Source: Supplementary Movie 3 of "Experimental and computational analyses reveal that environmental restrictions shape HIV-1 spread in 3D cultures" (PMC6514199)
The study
The authors embed primary human CD4 T cells in collagen gels as a tissue-like 3D scaffold, and combine virus measurements, live imaging and mathematical models to study how HIV-1 spreads between cells.

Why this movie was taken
It is part of the analysis of contacts between infected (donor) and uninfected (target) cells. Green: purified HIV-1 infected cells (PKH67 dye; infected with a virus variant that also encodes a surface YFP tag). Red: uninfected "mock" CD4 T cells (PKH26 dye). The two were mixed and embedded in dense (left panel; rat tail collagen I, 3.3-4.6 mg/ml) or loose collagen (right panel; bovine collagen I, 1.6 mg/ml). Wide-field bright field plus green and red channels, 10x objective, 37 °C, a single plane. Arrowheads were added by the authors to mark contacts. One frame every 30 s; the printed clock (h:min:s) runs from 00:00:00 to 02:59:30. Scale bar 20 µm.

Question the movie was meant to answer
How do infected and uninfected T cells move and contact each other in each of the two collagen gels?

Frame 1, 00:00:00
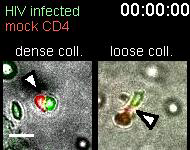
HIV-1 can spread between CD4 T cells when an infected donor touches a target. Viral Env on the donor binds CD4 and a coreceptor on its partner, and in other work a lasting contact can organise into a virological synapse where virus buds and is transferred. T cells usually crawl through collagen in an amoeboid way, squeezing through gaps between fibres, so the matrix can change both how often cells meet and how long they stay together. This movie follows that balance in two gels that differ in collagen source as well as density. The membrane dyes identify donor (PKH67) and target (PKH26); they do not report virus transfer.

Both marked pairs are already in contact, so their first encounter was missed. In dense collagen, two compact cells press together along a broad, flattened interface, and a spindle-shaped PKH67 cell nearby may be crawling. In loose collagen, an elongated donor meets a rounder target through a narrow PKH26-bearing neck, probably a uropod or a stretched protrusion of the target. That shape suggests a motile or pulled pair, but one frame in a single plane cannot establish movement, adhesion strength or a synapse. How long each pair holds is the test.

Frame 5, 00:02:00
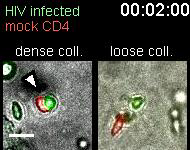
The loose-gel contact breaks within about a minute while the dense-gel pair holds. In loose collagen, the target keeps its neck against the donor at 30 s and has drawn it in by 1 min, when its PKH26 signal drops out for one frame but its outline remains. It then elongates and crawls away, shifting its body roughly 9 µm in all and reaching about 12 µm/min, within the range reported for T cells in collagen [PMC2276041]. Leaving with the former neck at its rear favours a uropod, probably detached by actomyosin contraction. The donor stays nearly in place and becomes more compact, so the target's motility seems to end the contact; any Env–CD4 adhesion was too weak or too brief to hold it. The departing target uncovers a dark body that stays put beside the donor, so the target's round, dark shape at the start was partly this body, whose identity is unclear.

In dense collagen, the pair stays pressed together with only slight reshaping, through adhesion, confinement by fibres or low motility. The spindle-shaped PKH67 cell beside it has not moved, so its shape alone was poor evidence for crawling.

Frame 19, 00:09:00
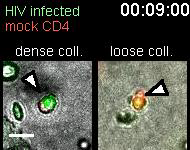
In loose collagen, motile targets come to a nearly stationary donor one after another. The first target crawls to the edge of view, and by 5:30 a second PKH26 cell enters from the opposite side. It advances roughly 10 µm/min and touches the donor with a narrow tip at 8:00. A minute later its body lies on the donor and the two dyes coincide. In this single-plane wide-field view, that most likely means the target has crawled over or under the donor; the overlap does not show fusion, dye exchange or virus transfer. The donor, now rounded, has barely moved, so target motility is generating the encounters here. The dark body stays behind as the first target leaves, so it was not part of that cell.

In dense collagen the original contact survives to 9 min but is not rigid. The partners roll around each other by roughly 60°, mostly between 5 and 7 min, and overlap slightly more, yet most of the target stays exposed. Its loss of PKH26 at 9:00 is a one-frame imaging dropout, because its outline remains unchanged. The neighbouring spindle-shaped cell stays put, consistent with poor motility or confinement.

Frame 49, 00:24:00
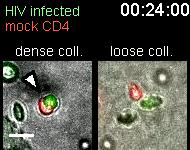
In loose collagen, the second encounter lasts much longer than the first and ends with both partners polarising. The target stays over the donor until about 16:30, then slides off between 19:00 and 21:30. The authors mark contact until 23:30, about 15.5 min in all, and by 24:00 only adjacent tips might touch. Two separate cells with distinct dyes emerge, supporting overlap in depth over fusion. The donor stretches to about 18 µm and shifts its body roughly 10 µm away while the target tapers and withdraws the other way. Infected cells here can therefore move, and donor motility probably helped break this contact. The longer hold could reflect transient Env-CD4 adhesion or simple crowding on a fibre path; neither this nor virus transfer is resolved. Another PKH26 cell, out of focus, lingers nearby without reaching the donor.

In dense collagen, the original pair remains joined and in place; the cells rotate slightly, exposing more of the target. Contact there has outlasted two loose-gel encounters.

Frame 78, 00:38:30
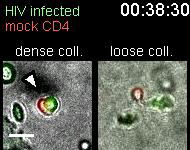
In loose collagen, the partners separate and then both slow down, so motility here is intermittent. After its last tip-to-tip approach the target pulls away, then rounds up by 29:00 and stays almost in place, probably having lost front-rear polarity. The donor keeps remodelling: at 26:30 it pushes out a lobe beyond a narrow waist, an hourglass shape typical of amoeboid cells squeezing through a fibre gap. The lobe then swings round, and the body shifts only about 8-9 µm over the whole interval. Around 33:30 its trailing end stretches back to, or very near, the target, then withdraws by 36:00, so proximity did not become a stable contact. By 38:30 the target grows a thin process past the donor's near end, the first sign that it is repolarising. Its sudden dimming in that frame is an imaging dropout, since the PKH26 cell at the edge fades too.

In dense collagen, the partners roll by roughly 60° into a side-by-side arrangement by 30:00, then partly back, but never part. Contact has now lasted at least 38.5 min, consistent with confinement, adhesion or both.

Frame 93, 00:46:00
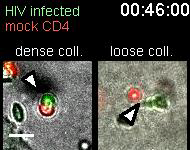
In loose collagen, the partners re-establish a marked contact without the target travelling to the donor. The target's process becomes a stretched body nearly 19 µm long at 39:00, leaning alongside the donor's tip without clearly joining it, then draws back into a sphere by 40:00. At 42:00 it pushes a lobe the other way, away from the donor across a narrow waist, but rounds up again by 43:30 almost where it began. These two abortive polarisations suggest failed squeezes through pores or an unstable front. The donor keeps a broad body with a tapered end toward the target, and by 46:00 that tip reaches the target's edge, where the authors mark contact. The process could be a uropod or a tether left from earlier contact; a thin membrane bridge may be unresolved here.

In dense collagen, the joined pair turns by roughly 60-70°, mostly before 42:00, without parting, so the interface tolerates cell movement. From 42:00 a PKH26 cell also appears against the PKH67 cell in the corner and shifts around it, suggesting that dense gel does not immobilise every target.

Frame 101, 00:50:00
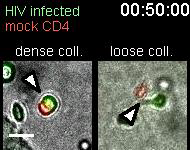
Contact persists in both gels while the cells keep reshaping, but dense collagen now also shows a contact that ends. The PKH26 target in the corner slides around its PKH67 partner and out of view by 49:30, about 7 min after it appeared. Some targets in dense gel can therefore move and detach, so the matrix alone does not fix every pair. The original pair stays joined for at least 50 min. It turns by roughly 45° by 48:00, then settles with more overlap between the dyes, best explained by one cell lying partly above the other.

In loose collagen, the donor holds its narrow process at or near the target while its body broadens away from it, most clearly at 48:30, then rounds up. This may be a uropod retained during failed forward movement, or an adhesive tether. The target shifts about 6 µm, mostly after 48:00, without clearly leaving. Its sudden dimming at 50:00 coincides with loss of the other PKH26 signal at the edge, so it probably reflects imaging rather than dye loss.

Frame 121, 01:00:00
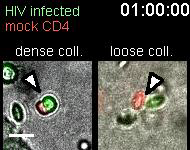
In loose collagen, the target breaks away and then crawls back to the same donor, so contact here is repeatedly lost and rebuilt. The target elongates by 51:30, and by 53:30 it has withdrawn, trailing thin processes toward the donor, whose own narrow extension has shortened. These are probably retraction fibres or a uropod, and whatever adhesion held the tips did not stop the target leaving. It then reverses and travels roughly 16 µm over 6-7 min, slower than the approach at 8 min. By 58:30 it lies flank to flank with the donor, and the authors mark this contact at 1:00:00. The donor rounds and reshapes but shifts little, so the target rebuilds the contact. Chance reversal along a fibre path could explain the return as well as attraction. Its PKH26 signal recovered by 50:30, confirming an imaging cause for the earlier dimming.

In dense collagen, the pair remains joined at one hour. The dye overlap shrinks gradually over the last few minutes as the partners roll slightly apart in depth, not through separation; the PKH26 dimming at 1:00:00 itself is another one-frame imaging dropout.

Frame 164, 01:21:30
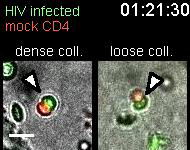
In loose collagen, the rebuilt contact deepens and becomes the longest there so far, held since 58:30, about 23 min. This time the donor closes the gap: it shifts roughly 13 µm by 1:03:30 and ends up above or below the nearly stationary target, either by crawling or by being drawn in through the contact. An undyed cell crawls in, lies against the edge of the overlapping pair from about 1:04 to 1:05, and moves on out of view by about 1:08, so a passing neighbour does not break this contact. The cells overlap until about 1:09, then slide apart into a stacked pair by 1:14:30 without separating. Both are now compact and rounded, so the contact may last because polarity and motility have fallen, with or without Env-CD4 adhesion; a synapse or virus transfer remains unresolved. The target's dimming at 1:21:30 coincides with loss of the neighbouring PKH26 signal, so it is probably an imaging effect. A second, irregularly shaped PKH67 cell has entered by 1:18 but does not reach the pair.

In dense collagen, the partners roll back and forth, exposing more or less of the target, yet stay joined at 81.5 min. Long contacts are therefore not exclusive to dense gel.

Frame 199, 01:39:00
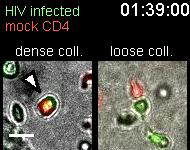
In dense collagen, a motile PKH26 target brushes past two infected cells in turn without being captured. It enters by 1:22, lies against the spindle-shaped PKH67 cell from 1:22:30, bridges it and the joined pair at about 1:25:30-1:26:30, and has crawled clear by 1:30. Contact thus lasts about 4 min with the first and 2-3 min with the pair. The target is irregular and lobed, as in amoeboid crawling, and covers roughly 6-7 µm/min once free. This weakens gel confinement as a general explanation for long contact, although local pores may differ; adhesion or low motility of the partners is more likely. The pair remains joined at 99 min, with more overlap between its dyes. Its PKH26 signal vanishes at 1:33 in the passing cell too, so that is an imaging dropout.

In loose collagen, the partners slide over each other again from 1:24:30 to 1:26, and the rebuilt contact lasts through 1:38:30, about 40 min. The target points a tapered front away from the donor from 1:37 and by 1:39 has elongated and shifted roughly 5 µm, so renewed target polarity probably pulls the pair apart. The second PKH67 cell extends and reshapes, and the donor grows a thin process toward it, but they do not clearly meet.

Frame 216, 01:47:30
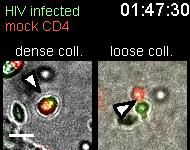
In loose collagen, the target completes its separation from the donor, loses its polarity and drifts back into contact. A gap between the bodies settles the earlier doubt: the long contact did end. Instead of crawling off, the target rounds up by 1:42:00, and its centre is only about 5 µm farther from the donor at 1:43:00. It then closes roughly 7 µm, and the authors mark contact from 1:45:00, after a gap of about 6 min. The donor barely shifts and keeps a short knob facing away from the target, perhaps a uropod or bleb. Low target motility or a confined fibre path could explain the reunion; recoil of an unresolved membrane tether is also possible, and attraction is not required. The second PKH67 cell leaves view without joining them.

In dense collagen, the pair remains joined at 107.5 min. A PKH26 cell now lies against the corner PKH67 cell, so targets still reach infected partners there, though how long this one will stay is unknown.

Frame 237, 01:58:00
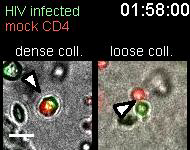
In dense collagen, another infected cell is visited and released while the original pair stays joined. The PKH26 target at the corner PKH67 cell slides from one side to the other by 1:49, then over or under it, masking most of its dye around 1:53. By 1:56 the PKH67 cell stands alone and rounder, so this contact held for at least 7 min and then ended. A second PKH26 cell crosses near the lower edge at roughly 7 µm/min. With neighbours this motile, low polarity or adhesion in the partners still explains the original contact, now 118 min old, better than a gel that immobilises every cell. The pair only rocks and partly turns back.

In loose collagen, the renewed contact persists for about 13 min, with both bodies staying rounded and nearly in place. The target moves slightly onto the donor near 1:51, then backs off by 1:56, perhaps briefly holding only by its edge, before lying close again. The donor's knob shrinks, consistent with a retracting uropod or bleb.

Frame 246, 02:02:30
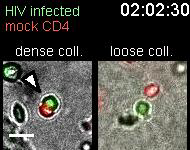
In loose collagen, the target repolarises away from the donor and crawls off, ending the renewed contact after about 17 min. It stays rounded against the donor until 2:00, extends a pointed front on its far side by 2:01, then stretches out with only its rear near the donor at 2:02. By 2:02:30 a gap separates the bodies. The target covers about 8-9 µm in the last 1.5 min, while the donor stays put and compact. Target motility again seems to end contact, presumably through renewed actin-driven protrusion and rear contraction; any Env-CD4 adhesion did not prevent release. An out-of-focus cell had just passed the target and moved off in the same direction, so both may be following a shared fibre path, though its identity is unknown.

In dense collagen, the partners roll until donor and target lie more nearly side by side, still joined at 122.5 min. The target's PKH26 loss at 2:01 is probably another imaging dropout, since its outline remains and the signal returns by 2:02.

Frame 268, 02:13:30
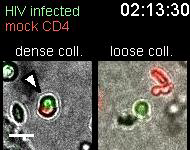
In loose collagen, two uninfected targets converge on each other while the donor stays rounded and alone, so cells here also meet without Env on either side. The departing target's crawl proved short: it rounds up by 2:04:30 and pauses near the donor until 2:06, then repolarises from 2:08, stretching to about 17 µm by 2:11:30 but moving its body only a few micrometres. A second PKH26 cell, in view by 2:08, elongates and advances at roughly 6 µm/min, reaching it by 2:13:30. The target then has a rounded lobe behind a narrow waist, perhaps a uropod or a squeeze through fibres. Shared fibre paths and chance crawling could bring the two together; their identical dye hides the boundary between them, so actual contact is likely but unproven.

In dense collagen, the original pair rolls until the donor covers part of the target, leaving a PKH26 crescent, and remains joined at 133.5 min. The PKH26 cell at the edge leaves view, again showing that nearby targets can move.

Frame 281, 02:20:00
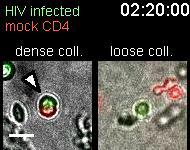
In loose collagen, the two uninfected targets cross and separate into distinct bodies, supporting the close contact suspected earlier and showing that such an encounter need not arrest both cells. The newcomer shortens as it meets the first target and lies over or under it from 2:14:30 to about 2:17. By 2:18 it emerges rounded on the far side, about 17 µm from where it started, still beside or touching its partner. The first target's rounded lobe stays almost in place while its body swings around and restretches behind the narrow waist. That lobe is probably an anchored uropod or a part held in a fibre pore. Their shared dye leaves some doubt about which cell is which. The donor stays round and still, untouched by either.

In dense collagen, the original pair rolls slightly, exposing more target, and remains joined at 140 min. A lobed, reshaping body appears nearby by 2:17, probably a crawling cell, but it does not reach the pair. It carries only a faint PKH67 signal, so it may be a weakly labelled or out-of-focus infected cell.

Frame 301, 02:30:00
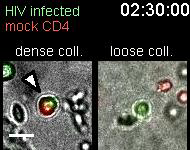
In dense collagen, the faintly PKH67-bearing neighbour works through the gel by alternately stretching and branching, which now confirms that the lobed body seen earlier is alive. Its tip forks at 2:23:30, merges into a slender, beaded form about 30 µm long by 2:25-2:26:30, then sprouts lobes again at 2:28:30, as in a cell probing several pores before committing to one. Its weak signal is close to that of the dim spindle-shaped cell, so it may be another infected cell, but that is not certain; at this length two adjoining cells are also possible. One lobe ends within a few micrometres of the pair without clearly touching. The pair turns by roughly 40° late in the interval but holds at 150 min; the neighbour may strain the fibres, though the pair also rolled without it.

In loose collagen, the two targets part completely by about 2:25. The first stretches to about 23 µm, then draws in its lobe and rounds up by 2:30, consistent with a uropod or pore-held rear being released. The newcomer moves only about 7 µm and also rounds up. The donor remains compact, with neither target touching it.

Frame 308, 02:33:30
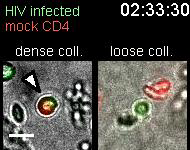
In loose collagen, the uninfected target farther from the donor regains polarity and crawls back to the other target, so their separation was brief. It stays rounded until about 2:31, is elongated by 2:32, and lies along its partner's flank by 2:33. It covers roughly 20 µm, mostly in the last 2.5 min, fast for this movie but ordinary for amoeboid T cells. The partner barely moves, then lengthens alongside it. A return without Env on either cell supports fibre paths or chance reversals as a cause of repeat encounters, though chemical attraction or T-cell adhesion is possible. The arriving cell's leading end is now within a few micrometres of the rounded, still donor, without clear contact.

In dense collagen, the faintly PKH67-bearing neighbour pulls back or swings away the lobe nearest the pair and extends others elsewhere. The pair shifts little as this happens, giving no sign of mechanical coupling, and remains joined at 153.5 min.

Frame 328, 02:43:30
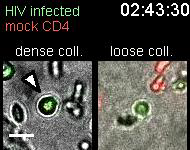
In loose collagen, the two uninfected targets part again while a newly arrived infected cell probes them briefly. They pivot into a V by 2:35, then one polarises and crawls roughly 10 µm away between 2:38:30 and 2:42, leaving its compact partner behind. Their tips nearly meet at 2:43:30, so a fine tether is possible. A PKH67 cell nears the compact target from 2:37 and probably touches it. By 2:42 it stretches at least 18 µm, its tip at or near the departing target, then shortens and draws back within 90 s. Env on this cell evidently did not secure either target. The original donor stays rounded and still.

In dense collagen, the faintly PKH67-bearing neighbour withdraws its side lobes, straightens, then sprouts lobes from its lower end toward the pair, while its rod-like upper part stays put. This suggests local pore probing, or a second adjoining cell. Another, undyed body elongates into view by 2:43:30. The pair's outline holds at 163.5 min; PKH26 vanished at 2:35 and returned, so its present loss is probably another dropout.

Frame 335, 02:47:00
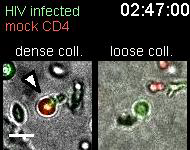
In dense collagen, a knob on a narrow neck forms between the long-lived pair and its faintly PKH67-bearing neighbour, either a donor protrusion pushed into the gel or a piece of the neighbour. The neighbour had extended a thin process to within a few micrometres of the pair at 2:44-2:44:30, and the knob first shows faintly in that gap around 2:45. By 2:47 it reaches roughly 8-10 µm beyond the rounded body. Donor dye concentrates toward the neck while PKH26 stays in the round body, which fits a donor regaining polarity and squeezing a lobe through a pore. The knob's own weak PKH67 cannot settle ownership, because the neighbour carries some and glow from the donor may add to it. The partners remain joined at 167 min. PKH26 returned at 2:44, confirming the earlier dropout.

In loose collagen, the newer infected cell and the compact target stretch toward each other and meet, or nearly meet, end to end from about 2:44:30. The infected cell then branches at 2:47, while the other target withdraws. The original donor remains still.

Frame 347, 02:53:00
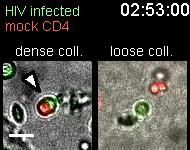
In loose collagen, the newer infected cell abandons the target and crawls quickly past the original donor, so infection has not removed its capacity for amoeboid movement. It swings along the target's side by 2:48, then travels roughly 30 µm in the next two minutes, staying long and slender, and is out of view by 2:52. Its rear probably brushes the donor around 2:50, yet the donor neither moves nor reshapes. The low motility of that donor is therefore its own state or a local trap, rather than a general effect of this gel or of infection. The released target stays put and becomes two-lobed, while the other target leaves view.

In dense collagen, the knob beside the pair gets no farther and sits closer to the body by 2:53. PKH67 spreads into a cap on that side, so the donor is shifting toward the neck or the pair is rolling, still joined at 173 min. The faintly PKH67-bearing neighbour rearranges from upright to sideways, with lobes reaching the knob, so whether the two touch, and who owns the knob, remains unclear.

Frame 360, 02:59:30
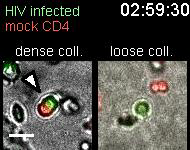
In dense collagen, the neighbour gathers its branches and rounds up against or very near the donor, while the original pair stays together to the last frame. It shortens from at least 25 µm to roughly 13 µm, curling into a compact body by 2:59:30, as expected if actomyosin contraction outweighs protrusion. Its faint PKH67 signal fades meanwhile, perhaps because it leaves the focal plane, so its identity stays open. The knob and neck disappear as it does so, so the knob probably belonged mostly to the neighbour, although a small donor lobe could have retracted. The partners roll into a more side-by-side arrangement that exposes more donor. PKH26 drops out at 2:54, 2:58 and 2:59 but returns each time. A faintly PKH26-bearing cell enters at the edge after 2:55.

In loose collagen, the donor stays round and alone, and the two-lobed target merely reorients.

Over three hours, the dense pair never parts, whereas loose-gel contacts last from about a minute to 40 min. With one followed pair per gel, this cannot separate matrix effects from cell state, nor show virus transfer.

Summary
HIV-1 can pass between CD4 T cells when Env on an infected donor engages CD4 on a target. Amoeboid crawling governs how often such cells meet and can also pull them apart. In loose collagen, a donor and targets repeatedly met and separated. The first contact broke by 1 min, and the next lasted about 15.5 min from 8:00. Tip contact was marked at 46:00 and lost by 53:30. A broad contact then held from 58:30 to about 1:38:30, and another from about 1:45 to 2:02. Targets usually left by elongating and crawling, and the donor sometimes moved too. From about 2:02 that donor stayed round and isolated, while two targets met each other and a second infected cell crawled past. In dense collagen, the marked pair rolled but never parted from 0:00 to 2:59:30, although nearby targets visited and left other infected cells, and one brushed the pair itself for 2-3 min. The membrane dyes cannot show virus transfer.

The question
Partly answered. In loose collagen, cells alternate between crawling and pausing, so contacts are serial, reversible and variable, from about 1 to 40 min (0:46:00 and 1:47:30 show contact; 2:30:00 shows the donor alone). In dense collagen, the marked pair moves little and stays joined for at least 179.5 min (0:00:00 through 2:59:30); its beginning and end were missed. Yet other dense-gel targets crawl and detach within minutes (present at 0:46:00 and 1:47:30, gone by 2:30:00). In the paper's companion movies of uninfected cells alone, many cells crawl and some stay put in both gels, with tracks that look longer and straighter in loose collagen. The present movie illustrates longer contact in dense gel, but with one followed pair per gel, and collagen source differing too, it cannot establish a general difference or its cause.

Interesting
First, the loose-gel donor is round and still for most of the first 19 min, reshapes and moves from about 0:20 to 1:05, then rounds up again and barely moves, while another infected cell travels roughly 30 µm in two minutes. The late arrest could reflect infection stage, declining viability, a local trap or a longer pause of the kind seen at the start. I am confident of the changes, not their cause. Viability and calcium reporters, with staged infection, could test this.

Second, separated cells often meet again, including two uninfected targets. Fibre paths, chance reversals or fine tethers could explain this without Env. Confidence is moderate, because target identity sometimes blurs. Fibre imaging, 3D tracking and comparison with random-walk simulations would help.

Third, the dense-gel pair rolls for hours without separating, so its interface tolerates movement. It may be a mobile adhesion, or two poorly motile cells confined together. The rolling is clear; adhesion is a guess. Env, CD4 or LFA-1 blockade, with fluorescent Gag in confocal 3D, could separate these and reveal any synapse.

